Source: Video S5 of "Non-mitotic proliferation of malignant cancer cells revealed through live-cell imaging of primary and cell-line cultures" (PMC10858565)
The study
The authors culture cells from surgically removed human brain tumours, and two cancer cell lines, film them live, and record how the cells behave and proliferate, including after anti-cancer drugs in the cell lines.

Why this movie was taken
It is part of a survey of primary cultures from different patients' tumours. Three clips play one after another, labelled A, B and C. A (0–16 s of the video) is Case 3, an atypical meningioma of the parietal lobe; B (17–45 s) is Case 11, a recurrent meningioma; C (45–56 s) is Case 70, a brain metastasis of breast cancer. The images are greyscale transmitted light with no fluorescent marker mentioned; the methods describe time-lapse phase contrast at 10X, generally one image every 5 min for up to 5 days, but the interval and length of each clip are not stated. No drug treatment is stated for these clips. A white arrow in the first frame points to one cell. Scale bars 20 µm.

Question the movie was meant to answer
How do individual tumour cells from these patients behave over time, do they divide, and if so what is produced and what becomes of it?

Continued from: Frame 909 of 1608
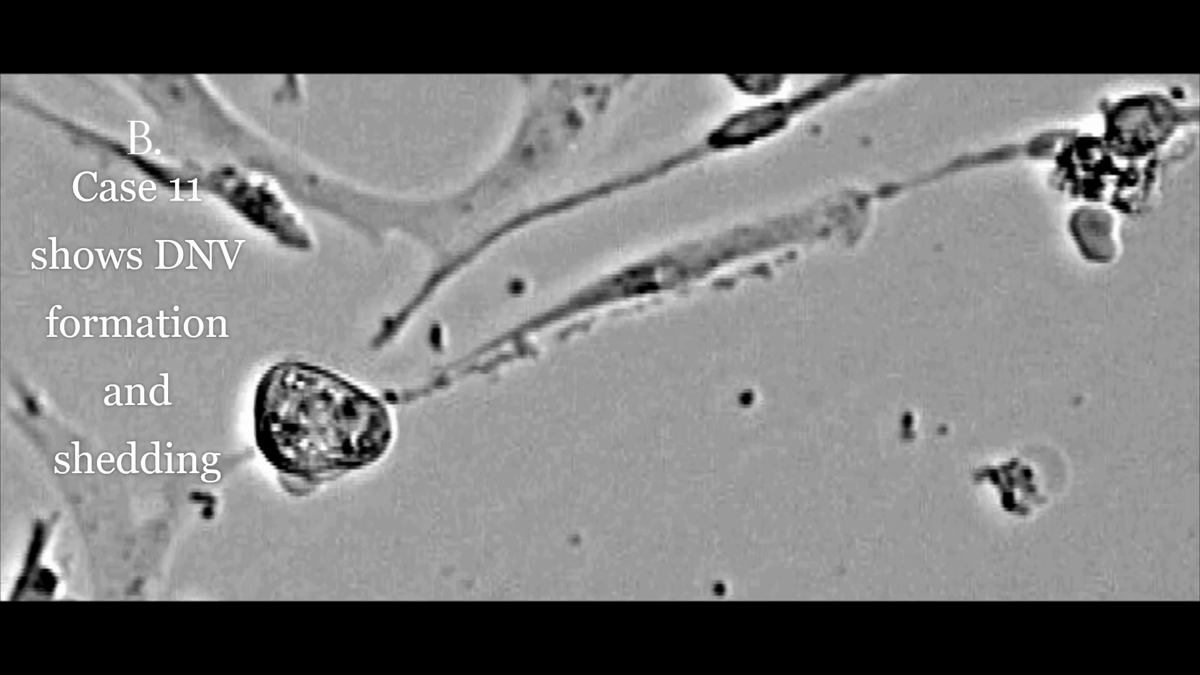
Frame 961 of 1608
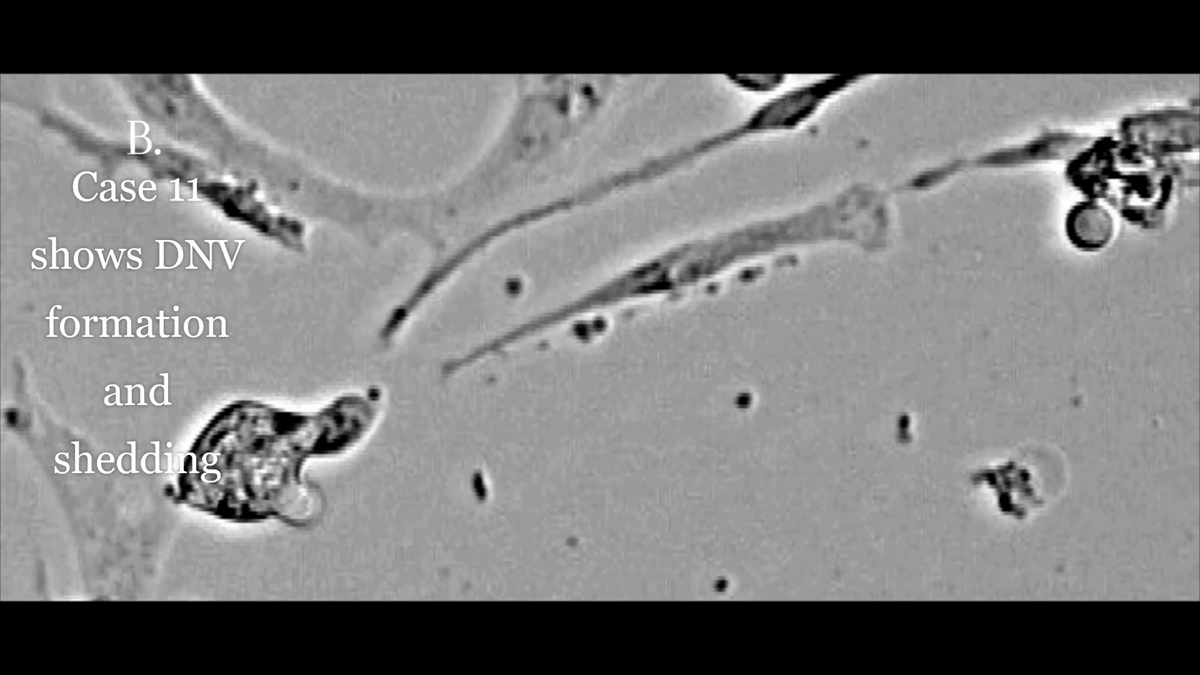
The large cell is becoming strongly lopsided, pushing a lobe toward the slender body while its opposite end draws into a point, probably re-adhering near the broad attachment. The triangle's corner lengthens into a dark, granule-bearing lobe, then a neck narrows behind it. An actomyosin ring cutting very unequal daughters, or a wide bleb with a contracted base, could both produce this; with no chromosomes resolved, neither division nor DNA in the lobe is established. The clear bleb on the flank swells, flattens and swells again, as expected of a weak cortex that repeatedly detaches and is re-contracted.

The thread to the slender body breaks late, leaving a short stub that then disappears. The slender body stays elongated and its far end fans out even though its link to the refractile cluster also parts, so its own adhesions and cytoskeleton, rather than tension, probably hold its shape. That fits an independent living cell, whatever its origin. The beads along its flank break into separate granules and the residue clump tightens, as expected of a retraction fibre falling apart, so they need not be membrane shed by this cell. A free rod drifting past was not released here.

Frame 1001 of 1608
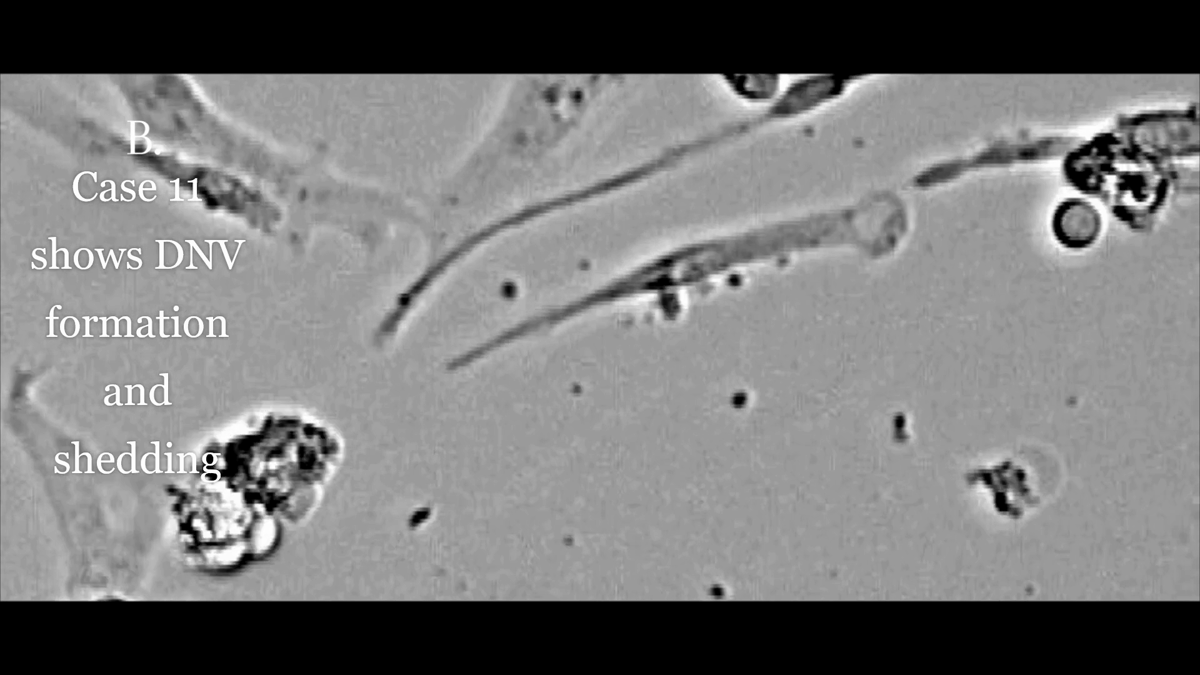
The large cell splits abruptly into two granular masses of similar size, still touching, which makes a late cytokinesis more plausible than I had judged. The necked lobe first lengthens and caps itself with a clear bleb. A new constriction then appears across the main body, and beyond it a second mass emerges toward the old attachment under large, refractile blebs, while the original body shrinks. The lobe is drawn back into its own half, so my earlier suggestion that its neck could be an unequal cleavage ring now looks unlikely.

Dividing cells often bleb at their poles, where cytokinetic contraction raises pressure against weak cortex, but blebbing this violent also fits apoptotic fragmentation or a faulty mitosis. A neighbouring cell joining the clump is less likely, given the shrinking body. The authors' arrows briefly mark both masses, probably as the announced DNVs, yet no nuclei are resolved and neither mass has respread.

The slender body stays elongated and detached, its far end rounding into a pale knob, while the clump of old tether residue ends up against its flank beside the dark centre.

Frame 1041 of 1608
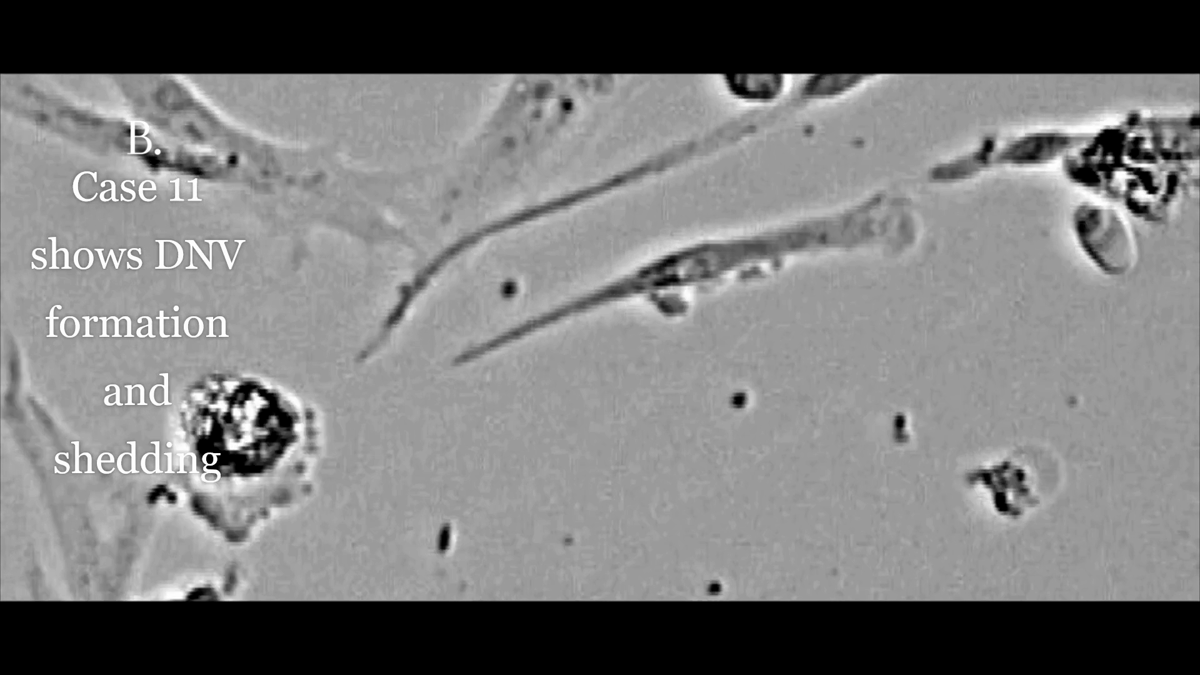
The two masses draw back together instead of separating as daughters, which weakens the late cytokinesis I favoured last time. The large blebs shrink first, as expected when actomyosin re-forms under bare membrane. The masses then pivot and press closer until their boundary is lost in one compact, granular ball. Furrow regression leaving one cell with two nuclei would do this, but so would one daughter sitting on the other, or an unstable single cell that never divided.

Late on, a thin, pale sheet with a beaded edge spreads from under the ball and extends into a point. This is probably an actin-driven lamella re-adhering, which argues against death, although collapsing blebs could leave a similar fringe. Nuclei remain unresolved.

The hooked row of dark granules beside the ball has lain on the dish since the cell let go of its broad attachment, so it is residue of that detachment rather than newly shed.

The slender body holds its shape while its far end changes from a round knob to a small fan. The clump at its flank loosens into a pale bump that stays in place, with no new release visible.

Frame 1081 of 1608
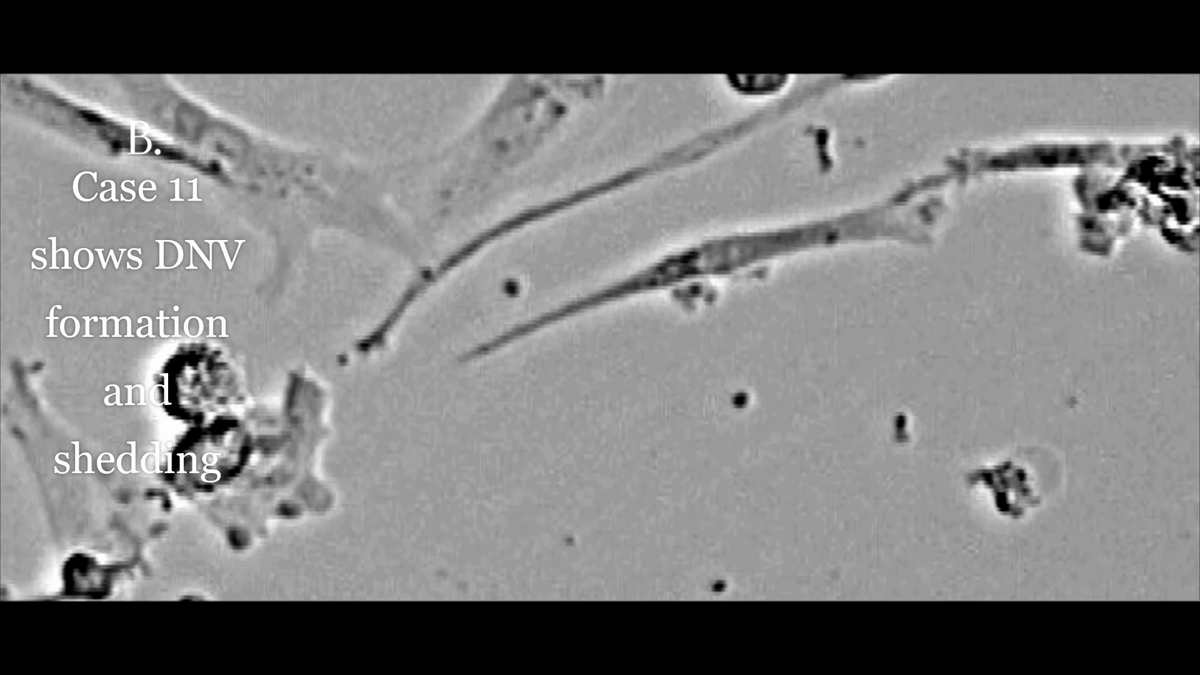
The two masses are separate bodies after all, behaving differently, so furrow regression into one cell, which I raised last time, looks less likely and late cytokinesis more plausible. The boundary reappears early and persists between a granular sphere and a dark-rimmed partner. From beneath the partner, the pale sheet advances as blunt lobes, then broadens into a jagged, thick-edged lamella, as expected if actin polymerization and new adhesions are respreading a living cell. The sphere shows no clear lamella of its own; it may be a delayed or injured daughter, or a lobe of the same cell. Nuclei remain unresolved.

The slender body's far end changes from a rounded fan to a ragged edge as the process from the refractile cluster lengthens to meet it, making contact but not proving fusion. The bump on its flank becomes granular yet stays put, so shedding remains unproven. Late on, the smooth oval beside the cluster gives way to a ragged, granular mass, possibly after rupture or collapse.

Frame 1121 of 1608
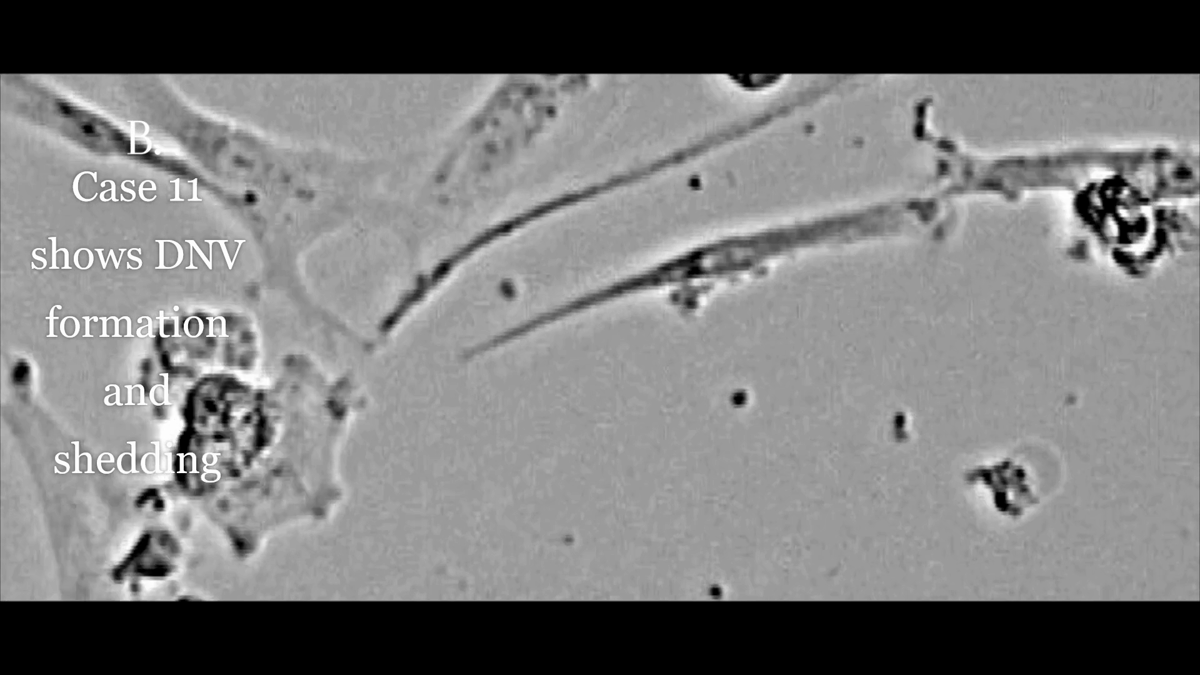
The formerly rounded cell's two halves now respread, but they also join at their core, so two living daughters and one binucleate cell are about equally plausible. The partner flattens first: its dark rim opens into a granular body behind a broad, jagged lamella, as expected when actin-driven protrusion and new adhesions replace cortical contraction. The sphere stays round longer, then abruptly puts out a pale, granular sheet on its far side while its dark centre shrinks toward the partner. My suggestion that it was injured now looks less likely than delayed spreading. That centre and the partner's granules soon lie inside one dark-rimmed core with no boundary between them, as after furrow regression, or when one daughter lies over the other; nuclei are unresolved. A dark knob swells at the lamella's corner, then shrinks without detaching.

The slender body's ragged end rounds into a smooth fan, then frays again beside the broadening process from the cluster. A free rod disappears as a similar hook appears on that process's tip, suggesting contact with drifting debris rather than shedding. The granules beside the slender body's flank stay in place.

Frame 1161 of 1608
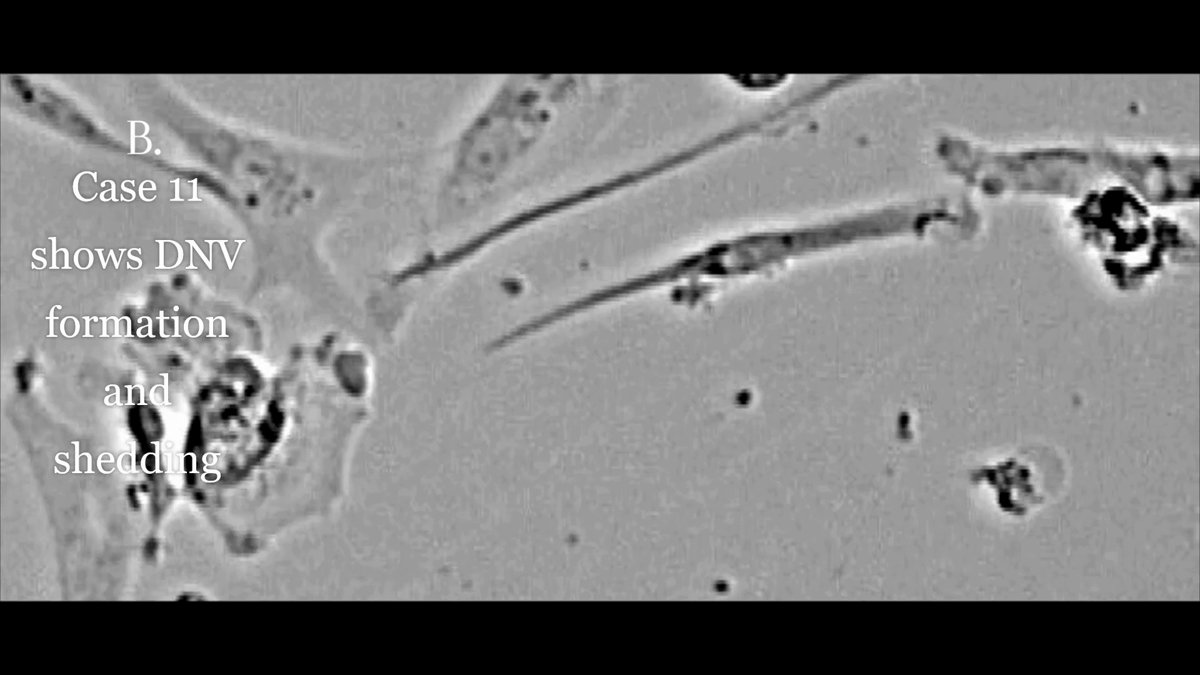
The respreading pair consolidates its adhesion to the dish, and both sheets survive, which supports living daughters. The partner's lamella smooths into a broad, pale sheet as its coarse granules thin out, and the other daughter's granular sheet flattens further. The thick core between them sharpens into one dark-rimmed oval, so a single binucleate cell is still possible.

At the lamella's upper corner, dark ruffles merge into a thick fan that curls and condenses into a compact, sharp-edged body. Actin-driven ruffling that folds back would fit this; macropinocytosis or a bleb is also possible. It stays at the cell edge, and its DNA content is unknown. A dark, refractile body from below moves up and elongates alongside the core, leaving a thin, knobbed tail, so it may be a migrating neighbour.

The hook I thought the cluster's process had captured comes loose, reaches the slender cell's fanned end and apparently sticks there as that fan shrinks, again suggesting capture rather than shedding. The slender cell's pointed rear retracts slightly, consistent with migration.

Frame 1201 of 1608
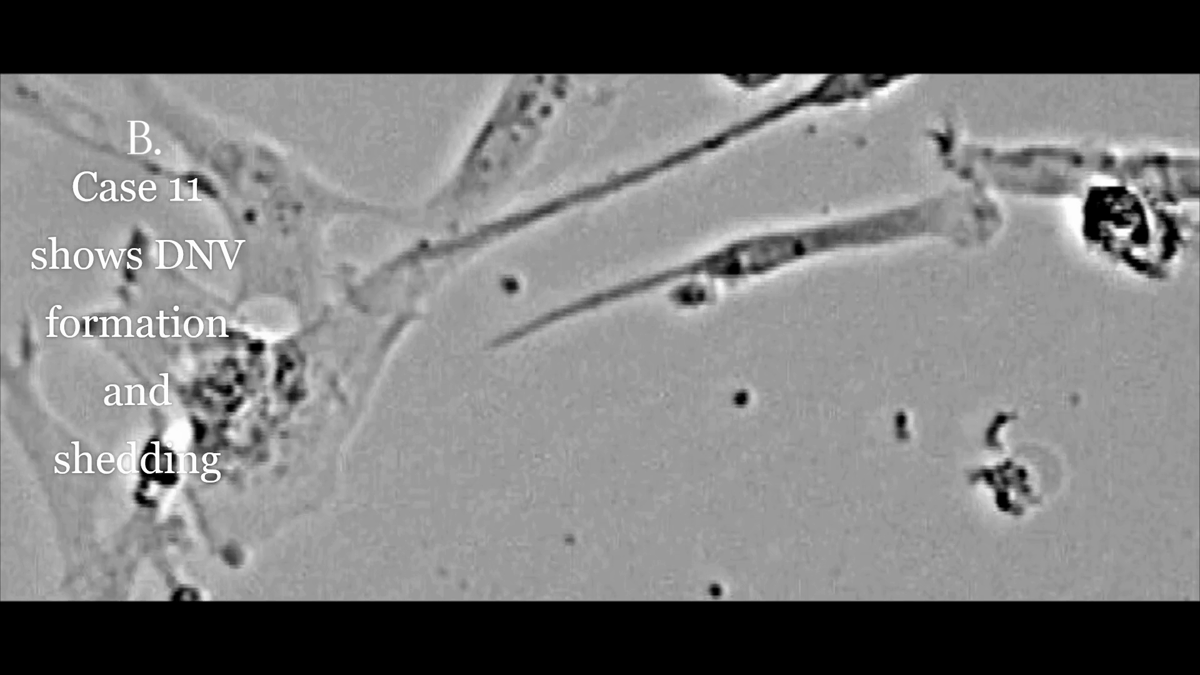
The respreading pair is flattening further, so actin-driven spreading and new adhesions are now dominating over cortical rounding. The dark-rimmed core loosens into a broad patch of granules, mostly late in the interval, as expected of a thinning cell with organelles gathered centrally. The partner's lamella reaches up to the small dark cell's process. Nuclei remain hidden, so two overlapping daughters and one binucleate cell are both still possible.

The compact body at the lamella's corner quickly shrinks to a knob, then a streak, then disappears into the edge; resorption of a ruffle fits better than shedding. A pale, rounded structure beside the core persists and flattens, perhaps a vacuole, bleb or enclosed gap.

The hook leaves the slender cell and drifts to the debris below, so my capture reading was wrong; the contact was transient. The slender cell is migrating toward the cluster: its rear retracts and its nucleus-like centre moves forward, while the condensing oval of tether residue stays where it was on the dish. Meanwhile the small dark cell's body returns along its process, reversing its migration.

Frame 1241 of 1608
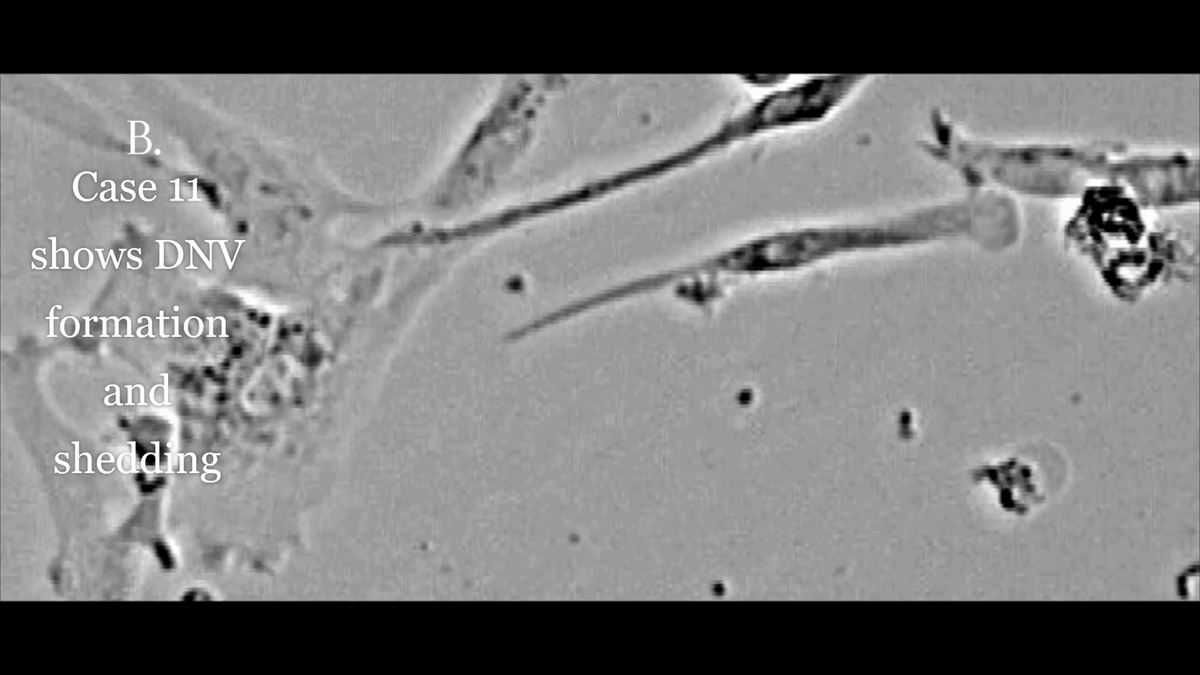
The respreading pair keeps thinning against the dish, so actin-driven protrusion and adhesion still prevail, with no sign of death. Its granules scatter into a looser patch, while the lamella's lower edge advances and ends in a ragged, ruffled margin. Among the granules, a pale, bright-bordered patch becomes clearer. It could be a nucleus emerging as the cytoplasm thins, but a vacuole or overlapping cell edge would look similar, so one binucleate cell is not excluded. The rounded structure above the core collapses to a bright rim without releasing a visible body, as expected of a closing gap or a resorbed bleb or vacuole.

The dark neighbour loses its knobbed tail, then remodels its lower process into a short, flared stump, probably by retraction. The small dark cell's body comes further back as its process tip withdraws from the lamella.

The slender cell's far end frays, then rounds up again as its nucleus, with dark nucleolus-like spots, keeps gliding toward that end and its rear follows. The ragged granules stay behind on the dish, so they are not attached to the part of the cell that moves. The free hook drifts away from the debris, another transient contact.

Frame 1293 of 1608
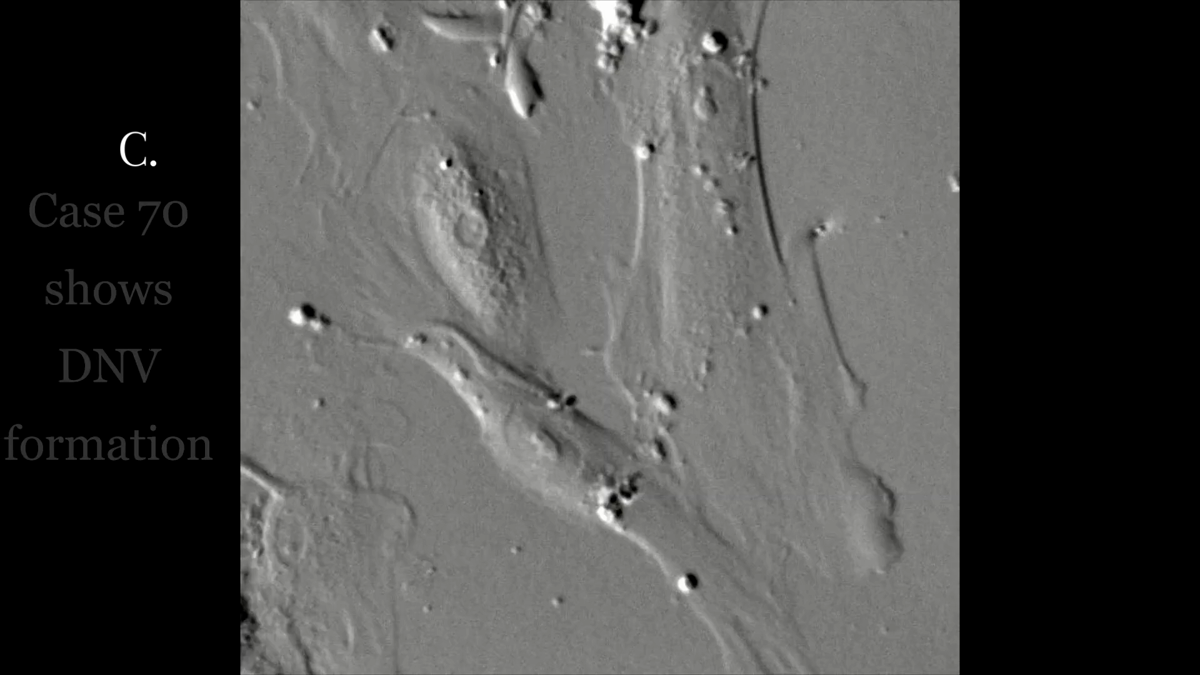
By the end of the Case 11 clip, the respreading pair is settling into interphase. The bright-bordered patch among its granules keeps an oval outline with dark inner spots, so a nucleus with nucleoli now fits better than a vacuole. A second granule-rich patch lies beside it, partly under the caption, and no second nucleus is resolved, leaving two daughters or one binucleate cell open. The dark neighbour broadens its lower process into a sheet, probably by renewed actin protrusion, correcting my impression of simple retraction. Late on, the small dark cell's far end becomes a free, shortened taper, consistent with detachment and retraction. The slender cell's nucleus moves on past the granule clump, which stays put on the dish, so this is a nucleated cell migrating away from old residue rather than one shedding it.

The new clip is a different patient's culture, from a breast cancer metastasis. Its flat and spindle-shaped cells are well attached, and several show nucleus-like ovals, suggesting interphase. Nothing is rounded for mitosis. Their shape cannot separate carcinoma from stromal cells, and refractile beads already lie along their edges, so those beads are not evidence of DNV formation.

